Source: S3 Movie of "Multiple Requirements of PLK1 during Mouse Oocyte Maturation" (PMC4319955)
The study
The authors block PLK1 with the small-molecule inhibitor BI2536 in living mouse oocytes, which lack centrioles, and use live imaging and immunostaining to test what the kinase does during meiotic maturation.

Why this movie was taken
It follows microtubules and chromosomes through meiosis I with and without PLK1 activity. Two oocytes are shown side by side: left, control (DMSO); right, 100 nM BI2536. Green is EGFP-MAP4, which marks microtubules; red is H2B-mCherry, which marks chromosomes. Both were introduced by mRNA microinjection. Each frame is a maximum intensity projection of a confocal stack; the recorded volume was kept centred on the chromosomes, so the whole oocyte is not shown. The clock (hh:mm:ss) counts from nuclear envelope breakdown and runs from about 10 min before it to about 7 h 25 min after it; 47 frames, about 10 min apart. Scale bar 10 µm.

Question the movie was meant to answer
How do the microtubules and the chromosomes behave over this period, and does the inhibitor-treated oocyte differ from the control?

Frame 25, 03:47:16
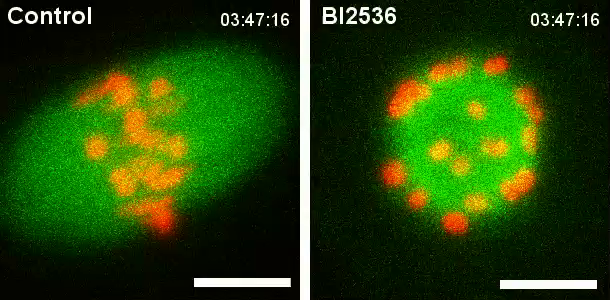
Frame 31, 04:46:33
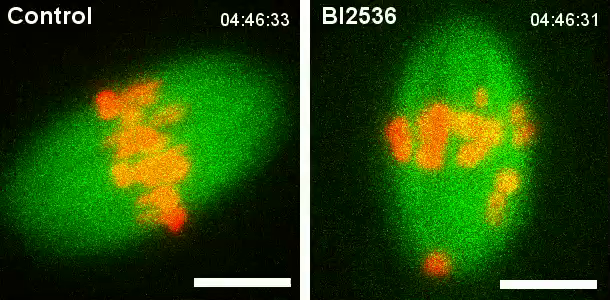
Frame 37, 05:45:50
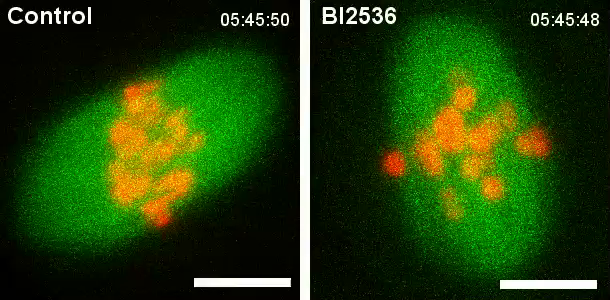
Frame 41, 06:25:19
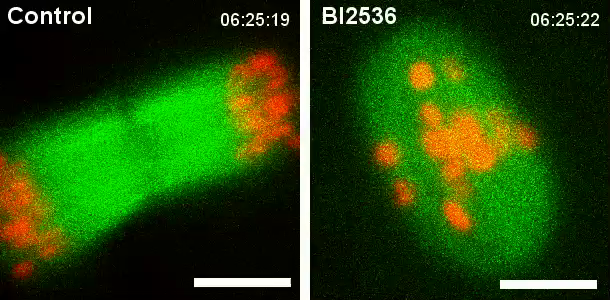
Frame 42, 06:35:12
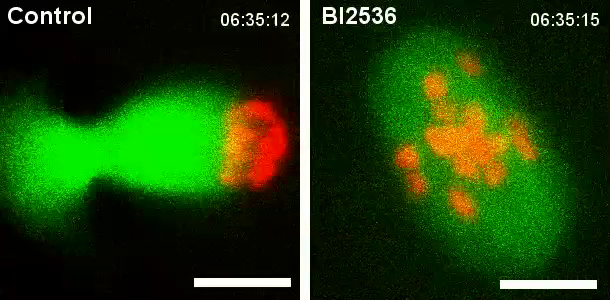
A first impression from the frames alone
Bivalents look stretched along the axis for a short period, then become round as the band scatters. Seen: around 05:06 several neighbouring bivalents are parallel bodies elongated along the spindle axis in the tightest band; by 05:46 many bodies are round and scattered, although spindle length is roughly maintained. Inference: homologous kinetochores may briefly come under opposing tension and then lose it, so the defect is in keeping attachments rather than making them. This gives a specific time window for losing them. Established: PLK1 supports kinetochore attachment in other systems.

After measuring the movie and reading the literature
Chromosome-pair stretch fluctuates; lasting loss of tension unproven
In the one oocyte with the kinase PLK1 blocked that could be measured, some paired chromosomes lie stretched along the spindle about five hours in and look rounder 40 minutes later, but stretched bodies are seen again afterwards, the one untreated oocyte also shows a fall before dividing, and nothing shows that tension was gained and then lost for good.

The key test, the distance between homologous kinetochores of each bivalent over time, could not be run, so the first reader's mechanism is untested here. In mouse meiosis I a bivalent is stretched when its two kinetochores are pulled to opposite poles. The reader saw stretch near 05:06 in one PLK1-inhibited oocyte, gone by 05:46, and inferred attachments made but not kept.

The picture is partly there, in 1 oocyte. At frame 33 several bodies are parallel and elongated near the axis; by frame 37 more look round. Chromatin texture along the spindle axis rises from 0.06 in the ball to about 0.2, reaches 0.36 at frame 33, averages 0.12 over frames 37-42 and 0.25 over 43-46. Elongated bodies are still visible later. Correcting for window choice weakens this: a dip with recovery has p = 0.18, or 0.008 without the low last frame. The single control also falls, from 0.34 to 0.21, and this survives correction (p = 0.005), but its recovery before anaphase does not (p = 0.93). So a fall is not specific to the drug, though control may be changing for its own reasons. Gross tilt is unlikely, as projected length is constant. Overlap is serious: 11-15 objects for 20 bivalents.

In S4, pairing kinetochore spots gave an apparent rise and fall, but a null with constant separation falls too as chromosomes crowd. The method is insensitive, so S4 neither supports nor excludes the claim. S5 shows no obvious collapse but does not resolve bivalents. In S6 the single oocyte given the drug at metaphase I keeps a compact plate, and the paper says alignment was stably maintained.

The source paper gives the underlying biology: poleward movement during biorientation attempts, more unattached kinetochores, shorter homologue separation, and some treated bivalents long and axial while others are short and polar. S4 Fig adds only spindle volume; S1E Fig shows a treated oocyte at 6 h with elongated bivalents. No time course of separation is plotted. The nearest other result, metaphase collapse in RPE1 cells (PMC6599003), is mitotic and one-way.

Conclusion (about 70%): incomplete, fluctuating bi-orientation viewed through an overlapping projection. Seen: lower chromatin alignment after frame 36 in one treated oocyte, and a fall in one control. Against my reading: the one-frame peak at 33 (z = 2.5), a somewhat wider inner band later, and the low last frame. Untested: that streaks are stretched bivalents, that any bivalent gained then lost tension, and that PLK1 loss causes it.

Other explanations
A. Tension made and then lost, a maintenance defect (first reader), about 15%. For: peak at frame 33, lower A at 37-42, wider inner band later, low A at frame 47; metaphase collapse is known in BI2536-treated RPE1 cells. Against: A returns at frames 43-46 with the drug present; the one-way fall is not significant after the scan (p = 0.14); control falls too; in S6 and Fig 6C alignment is 'stably maintained' when the drug is added at metaphase I (1 oocyte seen); S4 gives no crowding-independent fall (insensitive); some bivalents are already polar or off the band at frames 31-33; one fixed BI2536 oocyte at 6 h in S1E Fig still shows many elongated, roughly parallel bivalents.

B. Overlap in the projection or measurement noise alone, about 12%. For: 11-15 objects for 20 bivalents; scan p = 0.18; stacked bodies make streaks, e.g. frame 36. Against: A exceeds ball level in most frames and single elongated bodies are seen at 41-44.

C. Spindle tilt or focus, about 3%. For: the spindle turns and some bodies are dim. Against: projected length constant to about 1 um over frames 33-44. Roll is not excluded but would not shorten axial bodies.

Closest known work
Nearest: PMC4319955 (source, opened): same oocyte and drug; failed bi-orientation after the belt, short inter-kinetochore distance, unattached kinetochores. It lacks a distance time course; its late-drug experiment argues against a general maintenance defect.

PMC6599003 (opened, passages): in BI2536 nearly 80% of RPE1 cells reach a metaphase-like plate, then lose it ('metaphase collapse') through centromere disintegration. Same idea as the first reader's. Differs: mitotic human cells, sister chromatids, one-way scattering.

PMC12457643 (opened, passages): Kif11-haploinsufficient mouse oocytes; bivalents stretch in the inner equator but not the outer. Same read-out; differs in gene and in being spatial, not transient.

PMC5575893 (opened, passages): PLK1 inhibition at MI to MII in pig oocytes, attributed to unstable attachment, citing the source. No stretch dynamics in the passages read.

PMC7363986 (abstract opening only): vitrified oocytes, unstable attachments.

Left as new: only an unproven, possibly reversible dip in one oocyte.

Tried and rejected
Tests the claim needs. (1) Homologue distance per bivalent over time: not runnable in S3; in S4 tracks were too short, 0-4 pairs bridging any window. (2) Same bivalents stretched then round: not runnable, bodies overlap and frames are 10 min apart. (3) Attachment or MAD2 state at both ends of the window: not available. (4) Repetition: 0 of 3 movies. (5) Correction for window choice: run, a check, mixed.

Watershed shapes: 11-15 objects for 20 bivalents; the axial fraction does not follow the claim.

S4 minimum-distance pairing: the BI2536 mean seemed to rise 1.24 to 2.20 um and fall to 1.74 um. A crowding null with fixed 3.1 um separation also falls (1.94 to 1.58 um), with observed/null about 0.86-0.99 from frame 141, so the fall is explained by crowding. The measure is compressed (about 1.9 against 1.6 um where the paper has about 5.1 against 3.1), so this null is weak.

S4 H2B coherence: contaminated by drawn tracks, not relied on.

My earlier statement that control dips and recovers is withdrawn: its fall holds (p = 0.005), its recovery does not (p = 0.93).

